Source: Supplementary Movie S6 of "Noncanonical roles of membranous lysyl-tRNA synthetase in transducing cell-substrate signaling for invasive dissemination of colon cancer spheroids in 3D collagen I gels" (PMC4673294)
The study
The authors embed spheroids of human colon cancer cells with different KRS levels in 3D collagen I gels (2 mg/ml) and film them, to test whether KRS affects how cells behave at the tumour mass and its edge.

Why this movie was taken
It belongs to a set comparing parental, KRS-suppressed and KRS-overexpressing spheroids. By file order it is most likely HCT116 cells stably overexpressing myc-tagged wild-type KRS; it could instead be Movie S7, SW620 cells with control shRNA. The file carries no caption and the frames no cell label, so this is unsure. Single panel, greyscale transmitted-light view with a relief look; no fluorescent marker. Imaging began about 3 h after embedding. The printed clock runs from 00:00 to 001:21:29, read as days:hours:minutes (about 45.5 h). The legend's frame interval is garbled ("every minute for 30 min"), so it is uncertain. Scale bar 40 µm.

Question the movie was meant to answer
How do the spheroid and its cells behave over time in the collagen gel, and do cells stay in the mass or leave it?

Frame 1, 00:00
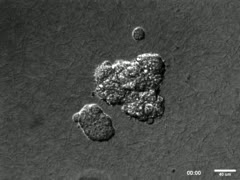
Human colon cancer cells sit here as cohesive clusters inside a collagen I gel, a simplified version of a tumour nest in stroma. In epithelial tumours generally, cadherin junctions and cortical tension hold such a mass together, while integrins let edge cells grip and pull on collagen; whether cells leave depends on the balance, and on whether they can squeeze through or digest the matrix. KRS normally charges tRNA with lysine, but in other work a membrane-associated pool stabilises the 67-kDa laminin receptor and promotes migration. The experiment asks whether KRS level shifts that balance; this spheroid probably overexpresses KRS, though its identity is unsure.

About 3 h after embedding, the cells are still largely collected together. The main mass, roughly 135 µm across, is lobed and coarse, with individual rounded cells bulging from its surface, so it looks like a loosely compacted aggregate. The neighbouring cluster has a smoother, continuous outline, suggesting tighter cohesion, apart from one bulging cell. A lone round body, about 23 µm wide and probably a single cell, shows no polarity. Fine short spikes at the main mass's edge may be early protrusions probing the surrounding fibrils, but no elongated cell or invading strand is visible yet.

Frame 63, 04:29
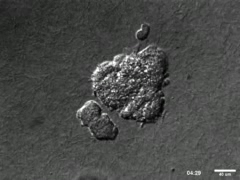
The cells have begun engaging the matrix, but the main mass still holds together. The lone cell breaks symmetry first: within an hour it puts out a thin process away from the mass, which lengthens and swings between directions. By 04:29 the cell body has partly moved into it, leaving a waisted, two-lobed shape. This suggests actin-driven probing followed by contraction squeezing the body through a tight collagen pore, though the net advance is only about 8 µm.

In the main mass, the deep cleft between lobes largely fills over the first 2.5 h while the far edge spreads outward, consistent with cells extending their contacts and rearranging; a notch later reopens. Short protrusions appear at several edges, and fine lines running outward from one side may be collagen under tension. No cell is seen leaving.

The smoother cluster draws in its bulging cell yet develops a deepening cleft, so its smooth outline did not mean fixed cohesion. Both lobes stay joined, probably remodelled by uneven cortical tension.

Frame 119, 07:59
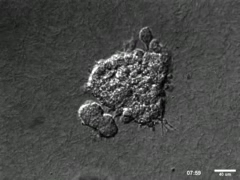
The edge cells now become more invasive-looking, while the mass remains joined. From about 05:29, one cell at the margin nearest the lone cell rounds up and bulges out; by 07:59 most of its body lies beyond the edge, still in contact. Weakened junctions or local cortical tension could expel it this way, and rounding for division is possible, though no division is seen. At the opposite corner, short spikes lengthen after about 06:29 into branching processes roughly 25 µm long, probably actin-driven and gripping collagen. No cell body has followed them.

The lone cell loses its waist and rounds up, then by 07:59 forms a thin process toward the mass, apparently touching it. This reversal weakens the earlier pore-squeezing idea and favours exploratory probing.

Elsewhere the mass's lobed margin smooths, suggesting local compaction. The neighbouring cluster's cleft shallows, then deepens again, so its tension fluctuates rather than steadily splitting it, and slender material now spans part of the gap to the mass.

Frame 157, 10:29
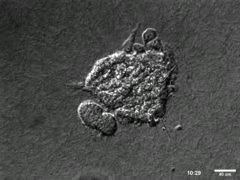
The mass now sends whole-cell extensions into the collagen from two sites, yet no cell body is seen detaching. Beside the lone cell, an edge cell starts elongating around 08:29 and by 10:29 is a tapered spindle reaching about 50 µm from the margin, its base still attached. From 08:29 another process grows at the pole above the neighbouring cluster, reaching roughly 35 µm. Such shapes suggest actin-driven extension with integrin grip, anchored at the rear by cell junctions.

Protrusion is not always productive: the branched processes at the opposite corner largely disappear by 08:59, leaving a thin thread and a stationary body of about 12 µm where their tips had been. Being smaller than nearby cells, it is probably a shed fragment.

The lone cell loses its process and settles against the bulging edge cell, suggesting adhesion rather than escape. The cluster's cleft becomes shallower, and the mass's edge fills most of the gap beside it, so regrouping accompanies invasion-like outgrowth.

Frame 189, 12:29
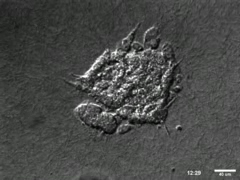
The mass shifts from a few isolated outgrowths to gripping the collagen around much of its rim, and still no cell clearly leaves. The pole above the cluster is drawn into a taper bearing two slender processes. From about 11:29 the margin running back from it straightens, and it ends in a new spike. A straight edge between two protruding corners suggests a contractile actin cable, or cells stretched between collagen anchors. The furrow opening just inside it by 11:59 fits local pulling on cell contacts.

The top spindle's tip barely advances, while its body swells near the base and stays attached, so protrusion outpaces body movement. The lone cell re-elongates away from the mass, still touching its neighbour. On the far side a spike lengthens and another spindle appears by 12:29.

A rounded cell emerges between cluster and mass by 10:59, then elongates beside both; it may have come from the mass or from another focal plane. The cluster's outer end becomes pointed, so it too is losing its smooth, tension-rounded shape. The presumed fragment stays still.

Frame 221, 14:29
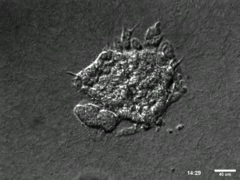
The mass turns over its grip on the collagen rather than building on it: older anchors give way, new ones form, and no cell clearly leaves. The pole above the cluster loses its taper and keeps one short spike, while the straight margin beside it softens and a rounded cell fills its upper corner. This fits weakened anchorage releasing tension. New fine spikes appear along the adjacent margin from about 13:29.

The top spindle gives up its single leading tip for a forked, shorter form, as if competing protrusions share its front. The lone cell extends a pointed process by 12:59, then shortens and thickens it while staying in contact with its neighbour.

At the opposite corner, the thread vanishes by 12:59 and a second small body appears near its former tip, strengthening the idea that retracting processes shed fragments. That corner rounds off, and the mass's edge arches away from the elongated cell between mass and cluster, suggesting local contraction. The cluster's two lobes become more sharply divided but stay joined.

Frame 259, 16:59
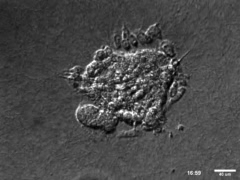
The rim is loosening into individual cells that stay close together, while the neighbouring cluster joins the mass. From about 15:29 the pole above the cluster pushes out as a rounded, cell-sized bulge carrying several roughly parallel spikes, with a notch behind it by 16:59. The formerly straight margin beside it breaks into rounded bulges, consistent with shared edge tension giving way to cell-by-cell contractility and weaker junctions.

Beside the lone cell, oval cells now form a short row, and a narrow gap separates much of it from the mass. This is the nearest thing to detachment so far, though contacts may persist out of focus. A rounded body separates from the lone cell's base; a neighbour parting or a division could explain it. The forked spindle returns to one tip.

The cluster's inner lobe loses its boundary with the mass, suggesting new junctions, while its outer lobe rounds up. A thin bridge links the elongated cell to the mass from about 14:59. On the far side, one spike lengthens to about 35 µm and the spindle swells into a lobed shape, so anchoring and regrouping continue together.

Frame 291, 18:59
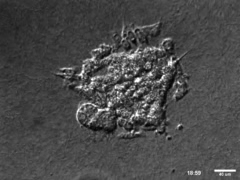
The rim keeps pushing into the collagen while its contacts with the mass are remade, so loosening has not become dispersal. At the pole above the cluster, the rounded bulge tapers by 17:59 and its spikes gather into a longer point, about 10 µm further out. Cells probably follow protrusions that have gripped collagen.

The lone cell stretches into a pointed wedge from 17:29 but stays beside its row. The mass's margin rises toward the row, and short processes now cross the gap, making earlier detachment look incomplete or temporary. On the far side, the lobed cell loses its thin tail to the mass by 18:59, suggesting rear retraction; other contacts may remain. The long spike nearby persists, a comparatively stable anchor.

At the opposite corner, one presumed fragment stretches at 17:29, moves about 15 µm outward by 17:59, then about 11 µm back by 18:59, while the other barely shifts. Changing shape and direction favour self-propelled movement over inert debris, though local pulling on collagen could contribute.

The mass also spreads toward the elongated cell, nearly closing the arch between them. A sharp straight border reappears along part of the cluster's inner lobe, so I overstated its merging. Inside the pole, a smooth trough widens, perhaps as rim cells pull away from the interior.

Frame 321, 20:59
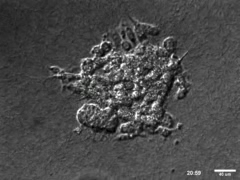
The rim keeps changing its hold on the collagen while more of its cells round up as separate units. At the pole above the cluster, the pointed outgrowth becomes a small rounded head on a thin straight stalk by 20:29 to 20:59. Its front has probably lost polarity while the stalk holds it to the mass; it could be a narrow cell or a process about to be shed. Beside it, a separate fine process at least 30 µm long extends straight outward by 19:59 and persists, so the same pole probes anew as its older point rounds up. Along the margin behind, cells bulge as distinct spheres, consistent with high cortical tension and weaker junctions. The trough inside the pole largely fills, so rim separation there was temporary.

The lone cell's wedge withdraws its point and extends another from its opposite side, switching direction without travelling away.

At the opposite corner, a cell bulges out and a process reaches the nearer presumed fragment. The other moves about 15 µm outward again over the two hours, after its earlier retreat, so it remains mobile, either crawling or carried by deforming collagen.

The crease across the cluster fades, again suggesting fluctuating tension, while a small protrusion grows from its outer lobe. The long far-side spike persists.

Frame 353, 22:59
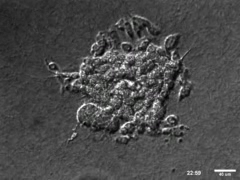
The rim continues to export cell-sized units into the collagen, and the head on its stalk above the cluster now looks more like a living cell than a process about to be shed. It sharpens into a round body and from about 21:59 puts out a fine process away from the mass, so it seems to have regained polarity while the stalk still tethers it. The cells rounded along the adjoining margin are partly drawn back, leaving a smoother edge, while two become one compact outgrowth.

At the opposite corner, the thin process gives way to an elongated, cell-sized outgrowth beside a bulging round cell, suggesting that cell material followed the protrusion this time. Another small body appears nearby, probably shed.

The cell at the far upper corner sharpens into a wedge, then swells into a teardrop on a narrow neck. The lone cell's group forms a continuous arch. The cluster's small outgrowth moves about 15 µm outward on a thread, and the elongated cell rounds up. The long far-side spike persists.

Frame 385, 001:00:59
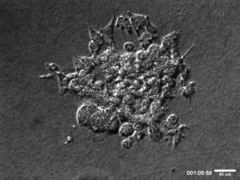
The mass is coming apart into separate rounded cells at one edge while the rest of its rim pulls harder on the collagen. Beside the cluster, cells round into distinct spheres by 23:29, the largest about 27 µm across. They still touch in a short chain, consistent with weakened junctions and high cortical tension; swelling, or rounding before division, is also possible. Inside the mass, the central ridge breaks into coarse round units and the trough near the pole reopens, so looser packing may extend inward.

The thread from the cluster's outgrowth breaks by about 23:59. The freed body is only about 12 µm, so it is probably a fragment rather than an escaping cell.

At the pole, the shoulder becomes ragged and spiky, and a thick process about 25 µm long appears beside the stalked head by 00:59. The lone cell's arch turns angular, with straight edges between points, suggesting tension between collagen anchors. The teardrop broadens into a wedge, the opposite corner branches further, and the long spike persists.

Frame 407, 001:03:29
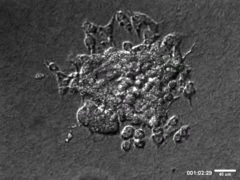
The mass now releases material at several points, most clearly as small groups instead of lone migrating cells. Beside the cluster, the chain of spheres compacts into four touching round cells by about 01:59, and a narrow gap opens between most of them and the mass. Their mutual adhesion seems to outlast their contacts with the mass, though links out of focus may remain. The largest stays round without visibly splitting since 23:29, which makes rounding for division less likely.

At the opposite corner, the branched outgrowth withdraws its processes and becomes a compact oval, probably two cells, further from the mass. At the pole, the thick process beside the stalked head detaches by 01:29 and shortens to about 17 µm; it could be a small cell or a shed piece.

Near the arch, two round cells now stand in a column on a thin stalk. The long far-side spike kinks, suggesting lost tension. Fine parallel streaks across the trough suggest that cells or matrix there are being stretched, while the cluster smooths into one dome.

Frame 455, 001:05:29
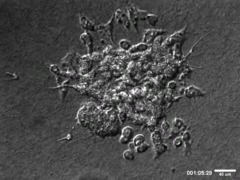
The mass now has a clear escapee. The piece freed at the pole travels about 45 µm farther from its origin between printed clocks 02:29 and 05:29, moving fastest between 02:59 and 03:29, and ends with forked processes pointing away. Such polarity favours active migration through collagen over passive drift. The piece is small, so it may still be a motile fragment. The freed body beside the cluster also grows a roughly 20 µm process, so calling it probably just a fragment was premature.

Elsewhere, release is slower and social. Beside the cluster, the four-cell group spreads apart as its outermost cell shifts about 17 µm outward. The largest cell becomes two-lobed, so division is again possible. Neighbouring cells line up behind a tapered tip, and the compact oval opens into a loose group that also takes in a nearby round cell.

On the far side, rounded cells sharpen into wedges and the kinked spike straightens, suggesting renewed traction. The arch loses one visible link to the mass.

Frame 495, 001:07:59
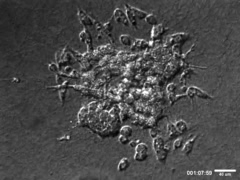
The mass sheds contacts at its rim faster than its cells migrate away, so separation outpaces travel. The presumed escapee stalls: it withdraws its forked processes and rounds up by 05:59, then by 07:59 has a long, thin process pointing outward, suggesting stop-start probing instead of steady migration. The freed body beside the cluster shows the same cycle: it keeps its long process through 06:29, shortens it by 06:59, then extends one in the same outward direction by 07:59, with its rear almost fixed throughout. Polarity therefore seems to be remembered, or steered by the same collagen, across each retraction.

The outermost cell of the four-cell group moves another 20 µm or so outward, elongating, while two-lobed pairs remain behind; these could be daughters or simply adherent neighbours. In the nearby loose group, gaps widen and one cell sharpens into a spindle. At the pole, the shoulder opens into angular cells joined by thin arcs.

Far-side anchorage is mixed: the long spike shortens by roughly 20 µm, so its renewed traction was brief, while a wedge cell extends its tip about 15 µm. Beside the arch, an angular outgrowth swells into a block reaching the arch's end, restoring apparent contact. Rounded cell outlines emerge across the cluster, ending its smooth-dome state and suggesting looser packing or higher cortical tension.

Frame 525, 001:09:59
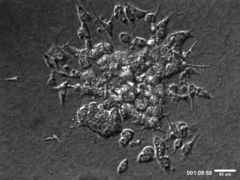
Released cells now behave more like separate migrants, though several keep finding neighbours. The freed body beside the cluster advances about 20 µm outward with a tapered front leading its compact rear, favouring active crawling by actin-driven protrusion and rear retraction. This strengthens the small-cell reading: in other work, cells stripped of their nucleus still polarise and migrate in one and two dimensions, but migration in three dimensions needs the nucleus (PMC7500557). The first escapee gains little ground, but by 09:59 becomes a slender outward wedge, apparently repolarising after its stall.

Other movement is social. The outermost cell of the four-cell group becomes spindle-shaped almost in place, while a two-lobed pair shifts sideways into contact with the lengthening file beside it, whose front advances roughly 17 µm.

Around the rim, polarity sharpens: the block beside the arch becomes an outward wedge from about 09:00, and the pole's stalked head a pointed cell. In the mass, a rounded lobe separates behind a groove near the pole as the adjoining margin recedes, suggesting continued loosening.

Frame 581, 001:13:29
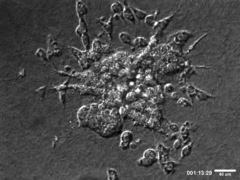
Release continues mainly through neighbours parting, while the two smallest migrants lose direction. Both the escapee from the pole and the body freed beside the cluster round up by 10:29, then put out new processes with little net travel. This fits loss and rebuilding of actin-based polarity, so I read their crawling too much as sustained migration.

At the pole, the shoulder cells open a clear gap by 12:59 and now stand as a small group, perhaps still tethered by a fine thread. Beside the stalked head, a pointed cell shifts outward and separates between 11:59 and 12:59. The outermost cell from the four-cell group covers about 26 µm to the edge of view, the clearest sustained departure.

On the far side, a spindle's tip advances roughly 23 µm, while a chain of rounded cells breaks apart. Small bright spheres sharpen inside the mass; they may be rounded or dying cells, though focus could contribute. The cluster stays compact, so loosening is uneven even in the same collagen.

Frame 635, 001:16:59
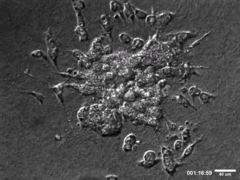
Anchoring and adhesion now pull rim cells both ways: some lose the mass, while others return to it. The column beside the arch stays attached through 15:59, but within the next half hour its base draws roughly 13 µm outward, leaving a gap. This abrupt release probably followed failure of the last junctions under tension. On the far side, a rounded cell that stood free moves about 15 µm back to the mass by 16:59, so separation remains reversible.

Freed cells repolarise without travelling far. The pointed cell beside the stalked head grows a thin outward process of about 30 µm, and a shoulder cell becomes a long spindle whose tail points to the mass. The pole's escapee first moves outward, then reverses by 14:59 and ends nearer the mass, while the cluster's freed body rounds up again. Beyond the four-cell group, one neighbour stretches into a spindle.

Most of the bright spheres lose their sharp brightness by 14:59, which suits changing shape or focus better than death. One stays in place through 16:29 and only dims at 16:59, so a dying cell remains possible there.

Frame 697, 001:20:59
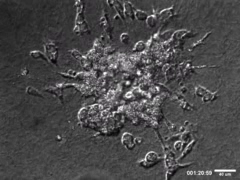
The rim remakes long-range tension while already freed cells keep migrating, so leaving and tethering still coexist. On the side opposite the arch, a straight strand between the mass's corner and the outlying file of cells becomes distinct by 17:29 and thickens, spanning about 45 µm. The file, now compacted into one elongated body, extends a process out of view by 18:29, lengthens its existing sideways process from 18:29 onward, and is joined to the neighbouring pair by a short bridge. It looks stretched between collagen anchors and cell links, although which cell built the strand is unclear.

The pointed cell beside the stalked head probably uses its process productively: its body advances into it by about 15 µm and the front becomes blunt. The shoulder spindle instead shortens, and the pole's escapee rounds up. On the far side, a long spike's tip advances about 20 µm, and a slender process from the mass meets a file of outlying cells by 20:59.

The sphere that had dimmed inside the mass, roughly 9 µm wide, brightens again at nearly the same place and persists from 18:29 onward. One long-lived round body makes cell death plausible, though unproven without a marker.

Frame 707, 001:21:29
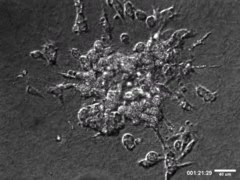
By the end, the spheroid is a spread, loosened mass ringed by tethered and released cells, so cells have done both: many stayed and others left. In this last half hour, the pole's escapee breaks its rounded state again and stretches to about 20 µm, pointing outward, another repolarisation without clear travel. Nearby, an oval cell at the mass's upper shoulder shortens and now seems to stand clear of its rounded neighbour, perhaps after losing a junction.

Along that shoulder and across the mass, granular areas resolve into rounded cells. Contractile rounding could contribute, but the change is so widespread that a focus shift is likely too. The strand to the outlying elongated cell and the long far-side spikes hold, so anchorage persists. The small inner sphere also persists, keeping cell death possible.

The pattern fits fluctuating adhesion and traction; this movie alone, with uncertain cell identity, cannot assign it to KRS.

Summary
The tumour mass behaves as a contest between cell-cell adhesion, which holds cells together, and traction on collagen, which draws edge cells outward. Junctions, cortical tension, actin and integrins are the likely machinery, but none is labelled. At 00:00 the cells form a lobed mass about 135 µm across, a smoother cluster and a lone cell. Over the first 15 h the mass spreads, meets the cluster and sends out processes that often retract; no cell clearly leaves. From about 15:30 rim cells round up or elongate and their contacts loosen, with an arch of cells forming by 22:59. Clear separation follows between 001:00:59 and 001:05:29, mostly as rounded cells or small groups, alongside small motile bodies. By 001:09:59 spindles and wedges surround much of the mass. Migration remains stop-start: cells lose and regain polarity, and some rejoin neighbours. At 001:21:29 a loosened core persists amid tethered and separated cells, which together span roughly 370 µm.

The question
The movie answers the behavioural question fairly clearly: cells do both. Most of the material appears to remain in a loosened core, while rim cells extend into the collagen and some separate. The frame at 14:29 shows outgrowth without clear departure, 22:59 a loosening rim, and 001:09:59 and 001:21:29 separated cells and groups. The best-supported departure is the cell from the four-cell group that reaches the edge of view by 001:13:29. Some gaps may hide out-of-focus links, and division could add cells. On whether KRS causes this, the answer is no. In the movie that is parental HCT116 by file order, the mass also spreads, protrudes and lets a few cells go, some by about 21:30, so departure is not special to overexpression. In the movie that is by file order a KRS-suppressed clone, small clusters stay compact, with protrusions but no clear departure in view by 001:05:29, as expected if KRS helps cells leave. That is one spheroid field per condition, with different magnification and starting size and uncertain identities, so it is only suggestive.

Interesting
1. Small bodies, about 12–17 µm long when freed, polarise, stall and repolarise. They could be small cells or motile fragments lacking a nucleus. Small cells are more likely, because in other work migration in three dimensions needs the nucleus (PMC7500557). Their motility is fairly certain; their identity is not. Nuclear and membrane labels, filmed in 3D, would decide.

2. The neighbouring cluster stays much more compact than the mass in the same gel, despite their contact. Its cells may have stronger junctions, higher tension or different KRS levels, or its initial packing may matter. The contrast is clear; its cause is a guess. Staining both for E-cadherin, phospho-myosin and myc-KRS, and repeating across many spheroids, would test this.

3. Separation appears reversible, as when a far-side cell returns to the mass by 001:16:59, and straight strands link separated cells to it. Tethers or tensed collagen could guide cells back. I am moderately sure of the return, less of the mechanism. Confocal imaging of membranes and collagen fibres, with laser cutting of strands, would test whether they carry tension and steer cells.

